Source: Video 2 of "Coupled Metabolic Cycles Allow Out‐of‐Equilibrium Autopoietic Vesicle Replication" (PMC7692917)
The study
The authors work with a cell-free, fully synthetic system in which an oily thiol (6) and a water-soluble disulfide (2) react to form a two-tailed surfactant (7). They follow surfactant concentration by UPLC and surfactant aggregates by interferometric scattering microscopy (iSCAT).

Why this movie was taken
It images aggregates of 7 formed in the reaction between 2.5 mM 2 and 1 equivalent of 6, sampled after 22 h. No cells, dyes or fluorescent markers are used. iSCAT detects changes in scattering at the glass-water interface when particles bind non-specifically to the glass; a bound aggregate appears as a dark circle whose contrast is taken as proportional to its mass. Single grey panel; the bar at right gives the contrast scale, from -0.03 (black) to 0.03 (white). No clock or scale bar is visible in the frames supplied; frame interval and pixel size are not stated.

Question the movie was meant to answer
Do particles bind to the glass in this sample, how often, and how strong and how variable is their contrast?

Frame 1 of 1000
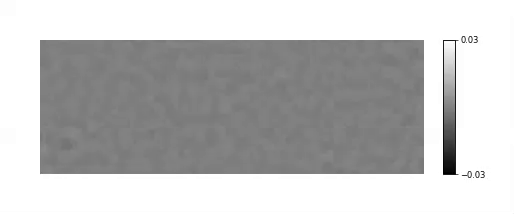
The system is a cell-free mimic of amphiphile metabolism: an oily thiol (6) meets a water-soluble disulfide (2), probably at the oil-water boundary, and the two react, presumably by thiol-disulfide exchange, to make the two-tailed surfactant 7. Its hydrophobic tails drive the molecules of 7 to assemble in water, as lipids do. In related systems such assemblies can take up oily reagent and speed further product formation, but this movie cannot test that. It samples the reaction mixture at 22 h and asks which aggregates land on glass, how often, and how widely their mass varies.

The contrast comes from scattered light and reports change, so a newly bound aggregate should darken the interface, while free aggregates, and probably long-settled ones, contribute little.

At this moment the interface is almost quiet: contrast stays near zero across nearly all the glass, with only weak mottling that is probably background noise and compression. One small, faint dark spot near an end of the field may be a low-mass aggregate binding, or a stronger event only partly captured in time; a single frame cannot separate these from noise. The quiet glass therefore does not mean that the solution lacks aggregates, only that few, if any, are landing now.

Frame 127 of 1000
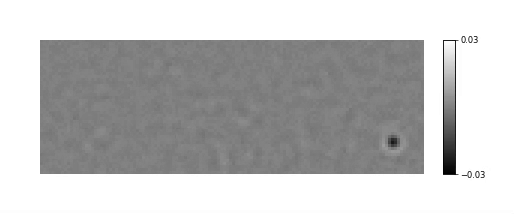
Aggregates, presumably of 7, are reaching the glass and sticking, and the traffic is brisker than the quiet start suggested: about a dozen dark circles appear between frames 17 and 127, usually one at a time but twice as overlapping pairs (near 99 and 109-111). Independent arrivals by diffusion would give such spacing.

The aggregates differ in mass, if contrast tracks it. Those peaking at 17, 57, 93 and 109 reach about -0.02, whereas those at 33, 49, 71, 111 and one of the pair at 99 reach the scale's limit of -0.03, so the heaviest are known only as minimum masses. The latest, at 127, is still darkening. Circles fade without their aggregates necessarily leaving, because unchanging scatterers drop out of the signal.

Attachment is partly reversible. The heavy aggregate that lands at 71 comes off about 10 frames later: the same spot is bright and just as strong at 81. A lighter one then touches that very spot at 87-89 and is lost again by 93-95. Bright spots at 23 and 55 report scatterers leaving from sites where no landing was seen, so those were probably bound before the movie began.

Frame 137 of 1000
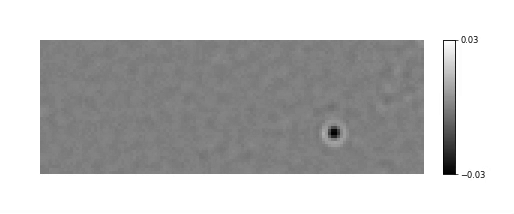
Two heavy aggregates, presumably of 7, land in quick succession at different sites. The first, still rising at frame 127, deepens to about -0.03 by 129, weakens by 132 and is gone from the signal by 135; the second emerges faintly at 132 and reaches about -0.03 or beyond by 137. Neither visibly drifts. This rise and fall probably reflects a sliding average passing over an abrupt binding step, rather than an aggregate growing and dissolving. A hop from the first site to the second is unlikely, because no opposite-sign spot marks a departure.

The first aggregate therefore probably remains bound, while the fate of the second cannot be judged until its signal has run its course. The two look similarly heavy, but the scale's dark limit could hide a difference. Two close arrivals fit chance clustering of independent landings and need not mean a faster binding rate.

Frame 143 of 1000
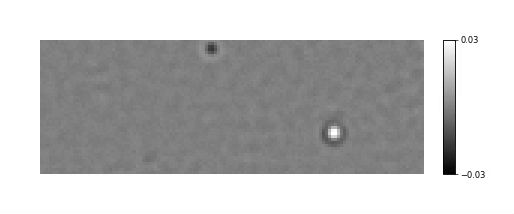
The second heavy aggregate, presumably of 7, comes off the glass after a brief stay of roughly six frames. Its site is dark at frame 137, weaker by 139, slightly bright at 140 and fully bright by 143, at the same spot and about equally strong. That matches loss of the whole scatterer, as non-specific contacts can release; a lift away from the surface while still tethered could look similar. The first heavy aggregate faded without such a reversal, which fits its staying bound.

Another aggregate lands far from that site, emerging at 139 and reaching about -0.02 by 143. It may be lighter, but it may not have peaked. The departure and landing overlap within the averaging window, so rebinding of the released aggregate is possible, though the weaker signal so far favours a separate arrival. A much fainter dark spot elsewhere could be a small aggregate or noise.

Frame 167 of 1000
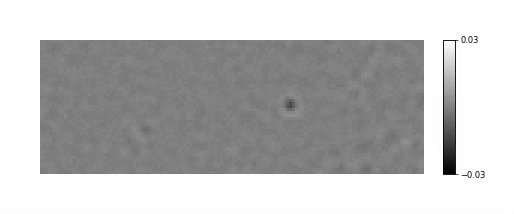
Aggregates, presumably of 7, keep landing singly after a short lull, consistent with independent arrivals by diffusion. The departed heavy aggregate's bright signal is gone by frame 149 and no dark circle returns there, so nothing visibly refills the vacated site. The aggregate that landed during its departure fades by 147 with no bright reversal in the frames that follow, so it probably stays bound.

Two more aggregates then bind. One takes a new site, emerging at 159, reaching about -0.02 at 163 and almost faded by 167. The other, at roughly -0.015 and still rising at 167, lands exactly where a heavy aggregate bound at 33 without a matching loss since. It may have attached on or beside that earlier aggregate, or the glass there may be stickier; a loss too gradual to see could also have freed the spot.

The landings at 143 and 163 each rise and fall within about eight frames, as a sliding average over an abrupt step would, so both were seen near peak. They look lighter than the two heavy aggregates, which fits real mass variation. Faint ripples toward one end after 155 could be scatter from something unbound in solution, or simply background.

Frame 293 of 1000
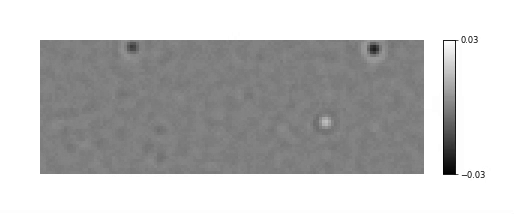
Aggregates, presumably of 7, keep both landing and leaving, and one spot on the glass is clearly used again and again. The site occupied at frames 33 and 169 takes a stronger landing at 189 (about -0.026), another at 265 (about -0.028) and a lighter one at 287. Each is far too late to belong to the same step. Only weak loss shows there, about +0.01 at 199, so material may be building up on a bound aggregate, or a sticky patch may empty too gradually to see.

A second site repeats as well, but it empties cleanly: where a heavy aggregate landed and left at 71-81, a lighter one lands at 251 (about -0.014) and leaves at 281 with equal strength, a stay of about 30 frames.

Elsewhere landings continue singly, including a heavy one at 195 and a middle-weight one at 279, and two well apart are in progress at 293. Strong bright spots at 261 (+0.025) and 289 (about +0.03), with weaker ones at 223 and 275, report scatterers leaving sites where no landing was seen, so they were probably bound before the movie began.

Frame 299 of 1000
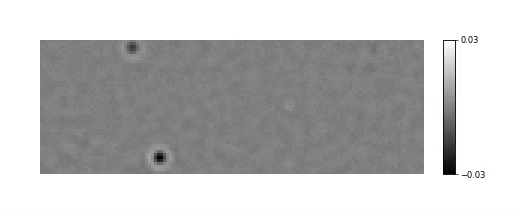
Three aggregates, presumably of 7, bind in quick succession at well-separated sites, each probably in one abrupt step spread out by the sliding average. The first, strongest at 293-295, weakens by 297 and is gone by 299 with no bright reversal so far, so it probably remains bound. The second, still rising at 293, peaks at 295-297 and is fading by 299. The third grows from a faint mark at 293 to -0.03 or beyond by 297 and holds at 299.

All were followed through their peaks, so their strengths can be compared: about -0.023 for the first, about -0.028 for the second, and at least -0.03 for the third, which the scale's limit cuts off. They therefore probably differ modestly in mass. Their closeness in time still fits chance arrivals.

The strong departure signal is gone by 295 with no dark circle replacing it. A weak bright mark appears from 295 at the repeatedly used site where an aggregate landed at 287; part of that aggregate may be leaving, or it may be shifting slightly against the glass.

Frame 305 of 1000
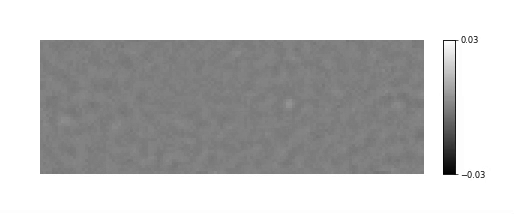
The three newly landed aggregates, presumably of 7, appear to stay bound, and no clear new one lands. The second has almost faded by frame 301 and the third drops to roughly half strength then, leaving only a trace at 303; neither site turns bright by 305. Their contacts have therefore outlasted that of the aggregate that left near frame 143, so attachment strength or contact area probably varies from one landing to the next. A slow release hidden in the noise cannot be excluded.

The weak bright mark is more informative. It stays in place from 295 to 305 at a steady, very low level of a few thousandths, on the site that has already taken five landings. It outlasts the signal of a single abrupt step and is far weaker than the landing at 287, so one whole aggregate did not simply leave. The material bound there may be lifting, rearranging or shedding small amounts, or several small losses may overlap. Fainter bright patches near both ends could be similar small changes or noise.

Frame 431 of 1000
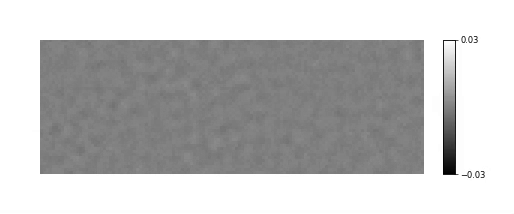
Aggregates, presumably of 7, keep binding in irregular bursts: four land between frames 345 and 357, two near 405, and only noise-level mottling remains at 431. Independent arrivals would give such clustering and gaps. The heaviest, at 351 and 405, reach -0.03 or beyond, and the others roughly -0.01 to -0.025.

One spot near the field's edge is visited twice, and both visits are brief. It is dark at 347 (about -0.02) and just as bright at 353; it is dark again at 407 (about -0.01) and equally bright at 413. Each aggregate therefore touched the glass for only about six frames and left whole, so the second did not land on top of the first. Either one loosely held body keeps returning, or this patch attracts short, weak contacts; the unequal strengths favour different visitors, unless visits shorter than the averaging window are understated.

Other losses are small: two weak bright spots near 369 and one cut by the edge near 410 suggest light aggregates leaving or bound ones rearranging. The lingering bright mark has gone by 309, so that change ended. Mixed dark and bright ripples in one corner near 326 probably come from something moving or poorly attached there.

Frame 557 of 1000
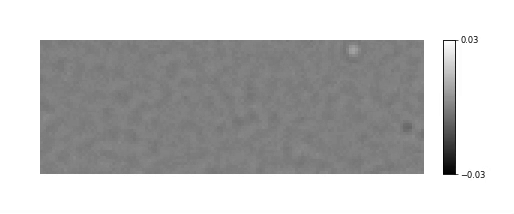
Aggregates, presumably of 7, are now coming off the glass about as visibly as they land, and several sites show both ends of a stay. At the spot used at 71-81 and 251-281, a third aggregate lands at 441 (about -0.023) and leaves at 475 at similar strength, about 34 frames later. A light one landing at 475 is answered by a similar bright spot at 555, some 80 frames later. The edge spot used at 347 and 407 takes another brief visit, dark at 450 and bright at 456. Such unequal stays fit weak, variable contacts, so fading without a prompt reversal does not prove lasting attachment.

Another site loses more than it was seen to gain. An aggregate lands at 517, peaking near -0.018, and a much stronger loss, at or beyond +0.03, follows there at 535. Both were seen through their peaks, so something else bound earlier probably left with it.

The most heavily used site gains again: an aggregate at or beyond -0.03 lands there at 445, followed by only a weaker loss, slightly to one side, at 457. A middle-weight aggregate also lands at 551 on the spot briefly occupied at 137. A faint dark spot at 557 may be a light aggregate or a landing caught off its peak.

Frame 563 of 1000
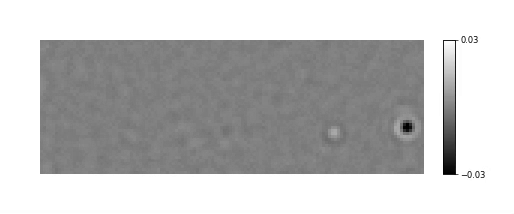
An especially heavy aggregate, presumably of 7, binds to the glass, so the faint spot at frame 557 was the start of its signal rather than a light aggregate. It deepens to roughly -0.025 by 559, passes the scale's dark limit by 560 and still holds there at 563, as a sliding average over one abrupt attachment would. Its broad black core and strong ring, the interference fringe of a strong scatterer, suggest that it may outweigh most earlier arrivals, but clipping leaves only a minimum mass. It could be a cluster, or an aggregate swollen with oily 6; contrast alone cannot tell. A bright bulge on one side of the ring may be uneven fringing or a small loss beside it.

The release at 557 is over by 560. Another scatterer then starts to leave a different site, faintly at 560 and near +0.01 by 563. This is the spot where a middle-weight aggregate landed at 551, so it is probably that aggregate coming off again after only a dozen or so frames, on a patch that also released a heavy aggregate at 143. The heavy arrival is too strong and too far away to be the same particle hopping.

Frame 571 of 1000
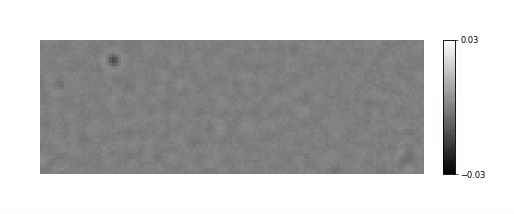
The very heavy aggregate, presumably of 7, seems to stay on the glass once it has bound. Its signal weakens to about -0.02 by frame 564, leaves only a trace at 567 and is gone by 568, with no bright reversal by 571, although a later release remains possible. The bulge beside its ring fades with it, which favours uneven fringing over a separate loss.

The other departing scatterer was heavier than I judged at 563, because its loss signal was still rising: it reaches about +0.02 at 564-567, drops by 568 and is gone by 571. That equals the roughly -0.02 with which an aggregate landed on the same spot at 551, so one middle-weight aggregate probably came and went whole, staying about 14 frames. Nothing visibly replaces it.

A new aggregate then lands far away, faint at 568 and about -0.01 by 571, probably still short of its peak. Rebinding of the released one is possible, but the distance makes an independent arrival more likely. A faint smudge near one corner at 568 and 571 may be weak attachment or background.

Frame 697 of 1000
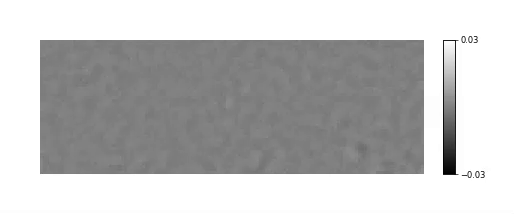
Aggregates, presumably of 7, go on binding through this stretch, while two that had been on the glass for a long time let go. At frame 589 a strong loss (about +0.026) appears exactly where an aggregate landed at 295 (about -0.023), and at 613 a loss of about +0.019 appears where one landed at 279 (about -0.020). Those stays of roughly 290 and 330 frames, ending at matching strength, show that even long-held aggregates can release whole. A lighter loss at 581 has no landing seen at its site.

Landings continue at about the usual pace: one at 617 close to the 613 release, far too soon and too close to exclude rebinding of part of it; one at 623; heavy ones at 637, cut by the edge, and at 647; and a middle-weight one at 689. The spot occupied at 137 and 551 takes two more brief visits, dark at 599 and bright at 605, then weakly dark at 665 and bright at 671, each lasting about six frames.

Weak mixed-sign ripples near 655 and 677 probably come from something loosely held or moving near the glass. By 697 the interface is quiet again apart from a small mark near noise level, an ordinary gap between arrivals.

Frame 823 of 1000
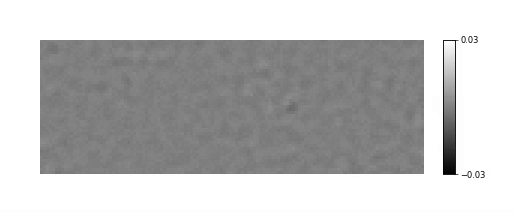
Aggregates, presumably of 7, keep landing at scattered sites at much the same pace: about a dozen bind between frames 719 and 815. They range from about -0.01 at 719, through several of -0.015 to -0.02 (729, 743, 801), to about -0.026 at 785, -0.028 at 815 and beyond the scale's limit at 757. Because most were followed through their peaks, this spread favours truly mixed masses.

Several contacts are brief. The light aggregate landing at 719 gives way to a bright spot of similar strength at the same site by 737, a stay of roughly 20 frames. The edge spot visited at 347, 407 and 450 is touched again, dark at 759 and equally bright at 765, so this patch repeatedly lets aggregates go within about six frames. By contrast, the aggregate bound at 743 gains a neighbour at 757, almost but not exactly on top of it, perhaps a second arrival or a slight rearrangement.

Another scatterer leaves at 799, near but not at the 785 landing site, so it was probably bound earlier. At 823 only one faint dark spot stands out, on the most heavily used site; it may be a light landing or the start of a stronger one.

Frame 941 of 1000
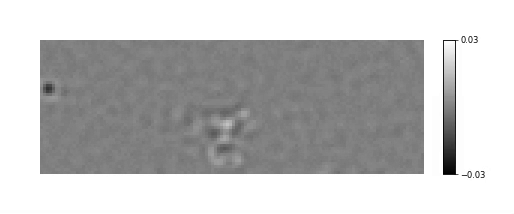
Something larger or more mobile than a firmly bound aggregate is disturbing the glass at frame 941. Mixed bright and dark patches span several spot-widths there; they were absent at 921 and began faintly near 933. One abrupt landing or release should give a single round spot, so this is probably a big, loosely held or passing body shifting within the averaging window: a cluster of aggregates of 7, a large vesicle or a droplet of unreacted oily 6. Several overlapping attachments and losses could look similar, and contrast here cannot be read as mass. Weaker ripples at the edge at 921 may be similar motion.

Meanwhile, single aggregates keep landing. The faint 823 spot becomes a heavy landing by 829 (about -0.027), at least the seventh at that site, followed by only a trace of loss near 840. Another reaches the scale's limit at 839, with lighter ones near -0.02 at 899 and 941 and about -0.01 at 863, 879 and 929. The 879 landing lies beside the 839 site but is slightly offset, so it is probably a neighbour; the 929 one uses the spot occupied at 71, 251 and 441.

Release continues too. A light aggregate landing at 835 leaves by 843, and a heavier scatterer, about +0.023, leaves at 861, close to but not at the 839 landing.

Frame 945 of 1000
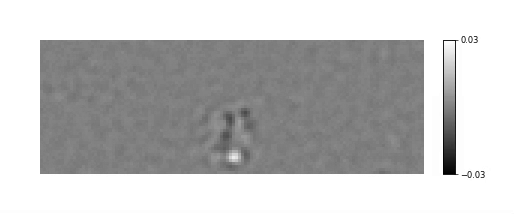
The large or mobile body is still moving at the glass and has not settled. Its mixed patches rearrange between frames 941 and 945 over much the same area, and one corner flips from bright to dark by 943. A single abrupt landing or release would keep its sign, so this favours a loosely held or passing cluster, vesicle or oily droplet that wobbles or shifts contacts. Height matters too, because it changes the interference and can flip the sign without any change in mass.

Beside it, a compact bright spot of about +0.025 stands out by 943 and persists through 945. It resembles a heavy scatterer leaving, but no landing was seen at that point earlier in the movie. Part of the body may have lifted, an aggregate bound before the movie began may have been dislodged, or part of the body may simply be passing at a height that makes it interfere brightly. The dark chain reaching from it by 945 may mark new contacts, but a path cannot be traced.

The middle-weight aggregate bound near the edge at 941 weakens at 943 and is gone from the signal by 945 without a bright reversal, so it probably remains attached.

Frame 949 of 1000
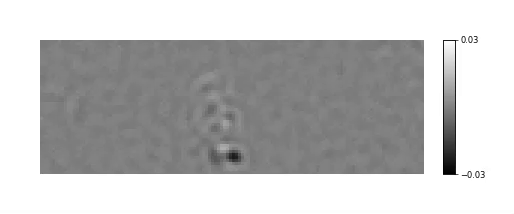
The large, mobile body is still shifting at the glass, and the apparent loss beside it has been reversed. The compact bright spot of frame 945 breaks up by 947 into a bright band flanked by dark patches, and by 948-949 the same site is dark, near -0.025, about six frames after it was brightest. No aggregate therefore left for good there.

A part of the body, or an aggregate of 7 already bound there, may have lifted briefly and settled back. Alternatively, something may have hovered there at a height that made it interfere brightly and then moved off. Because the signal compares successive time windows, a short-lived change appears once with each sign, so this dark spot is not good evidence for a new landing or its mass. The brief visits of single aggregates seen earlier gave the same six-frame reversal, in the opposite order.

The dark chain meanwhile gives way to weaker mixed spots reaching farther from that site, which suggests changing contacts or movement rather than firm attachment. Elsewhere no clear landing or release appears, so the disturbance stays local.

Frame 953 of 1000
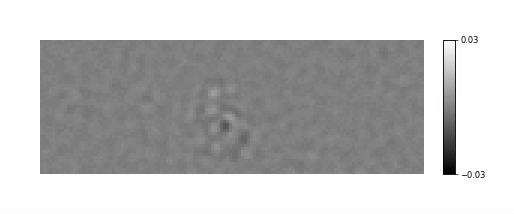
The large body at the glass keeps shifting, and much of its latest signal is a reversal. At four or so sites in its middle, spots that were dark at frame 949 are bright by 952-953, or the reverse, almost exactly in place. A body that changes contacts or height and then returns would do this, and so would one whose parts flicker past and move away, because a short-lived change shows once with each sign some six frames apart. Several aggregates of 7 landing for good would instead darken once and fade.

The heavy dark spot beside it, near -0.025 through 951, drops to a faint residue by 953, with no bright spot replacing it. Bright earlier, then dark, then nearly blank is what a brief lift and return, or a brief passage, would leave, so a new landing still looks unlikely.

The disturbance is weaker overall, but dark spots of about -0.01 remain in its middle, and its centre has moved away from that heavy spot. The body has therefore not clearly settled, and it may be travelling.

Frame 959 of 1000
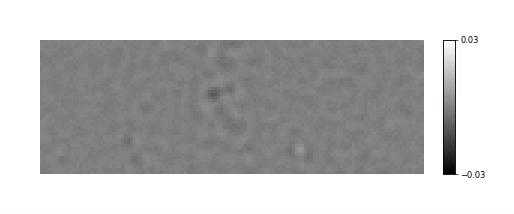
The large body at the glass is fading from view while its signal moves away, and its last strong mark is another reversal rather than a clear landing. The patchwork of frame 953 thins by 955, shrinks to a dark-bright pair by 957, and by 959 leaves one main dark spot, about -0.01. That spot and its faint neighbour sit almost exactly where bright spots were at 953, six frames earlier, as expected if parts of the body lifted and settled back, or hovered briefly and left. Final attachment of one part is possible, but this dark spot cannot be read as mass.

Since 951 the centre of the disturbance has shifted by several spot-widths across the field. That favours a body moving off along or away from the glass over one settling into firmer contacts, although both would quiet the signal.

Elsewhere, a light scatterer begins to leave at 959, just where a light aggregate landed at 929 (about -0.01). It is probably the same aggregate of 7, coming off after about 30 frames from a spot that has released others before. A fainter dark spot toward the opposite end may be a small landing or noise.

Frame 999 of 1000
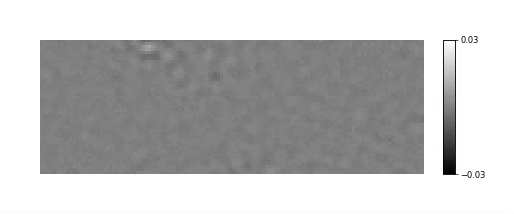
The large body has probably moved off rather than settled: its main dark spot is gone by frame 961, and weak smears then appear progressively nearer one long edge until about 967-969, after which that area is at background. A part that stopped on the glass would also fall silent, so this is not certain.

The scatterer leaving since 959 peaks at only about +0.01 near 961, matching the light aggregate that landed there at 929. Faint mixed marks linger around its site until 979, near noise level, so something there may still be loosely held.

No heavy aggregate lands; a light one may bind near 980. The edge spot visited at 347, 407, 450 and 759 is touched once more, dark at 989 (about -0.013) and about as bright at 997, so the bright spot near that edge at 999 is mainly the end of a short visit. Curved ripples near the opposite edge at 991-993 and mixed marks beside the bright spot suggest other bodies moving close to the glass.

Overall, particles, presumably aggregates of 7, bind independently in time but return to a few favoured spots, from about -0.01 to beyond -0.03. Many release, and mobile bodies complicate mass readings. Contrast alone cannot identify their composition.

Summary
Oily thiol 6 and water-soluble disulfide 2 react, presumably by thiol-disulfide exchange, to make the two-tailed surfactant 7. Its hydrophobic tails drive assembly in water, as lipids' tails do; in a closely related thiol-disulfide system the products are vesicles, which appear in iSCAT as dark circles with a bright rim (PMC11240260). This movie samples the mixture at 22 h and shows particles meeting glass, not the reaction itself.

The interface starts nearly quiet. From about frame 9, particles, presumably aggregates of 7, land throughout, singly or in short bursts, with no sustained lull. Each darkens its site for roughly eight frames, then fades because unchanging scatterers drop out of the signal.

Others leave as bright spots, and many of these match an earlier landing at the same site, so attachment is often reversible. A few spots are used repeatedly. From about 933 to 969 something large or mobile disturbs the glass, shifts across the field and fades toward an edge. Landing times look random and independent; landing places do not.

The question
Binding is answered clearly: compact dark circles with fringes appear throughout, for example at frames 33, 137, 297, 561 and 839.

Frequency is answered per frame: about 70 clear landings and about 30 clear losses, or roughly 7 landings per 100 frames. Landing counts vary from one stretch to another no more than chance would give. Very brief, very light and edge-cut events add a few more. Without frame interval or pixel size, no rate per second or area follows.

Strength is answered except at the extremes. Peak contrasts run from about -0.01 to beyond -0.03, with a median near -0.02. Most landings were followed through their peaks, so the variation is real. About a fifth reach the scale's dark limit, which hides the heaviest, and noise hides the lightest. In the companion movie of neat 7, landings stronger than -0.02 are about nine times as frequent per frame and nearly half of all landings reach the limit. The reaction sample therefore shows fewer and weaker aggregates, although concentrations and frame rates may differ. Composition cannot be read from contrast.

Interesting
1. Stays on the glass vary widely. Same-site reversals of similar strength give about six frames (137 to 143, and five visits to one edge spot), about 30 (251 to 281, 441 to 475), 80 (475 to 555) and roughly 290-330 (295 to 589, 279 to 613). Many others showed no release. Contact area or aggregate softness may differ. I am confident of release and of the closely matched pairs. Altered salt or coated glass would test the cause.

2. A few sites bind again and again, far more often than random placement gives. One takes at least seven landings (33, 169, 189, 265, 287, 445, 829) with only weak losses; another takes and releases aggregates at 71, 87, 251, 441 and 929; two more host repeated brief visits. The companion movie does not share these hot spots, so a fixed optical fault is unlikely. Sticky glass patches, or bound aggregates that capture others, could explain it, perhaps as an early step in clustering. Repetition is certain; its cause is not. Fresh and passivated glass would test it.

3. A large, mobile body changes sign in place (933-969). Its pattern reverses about six frames later, as a short-lived change must when successive time windows are compared, and it travels. Motion is therefore likely and mass cannot be read. Neat 7 gives similar mixed patches, so a droplet of 6 is not needed; a cluster or large vesicle of 7 would suffice. Cryo-electron microscopy, light scattering or an oil-specific dye could separate these.

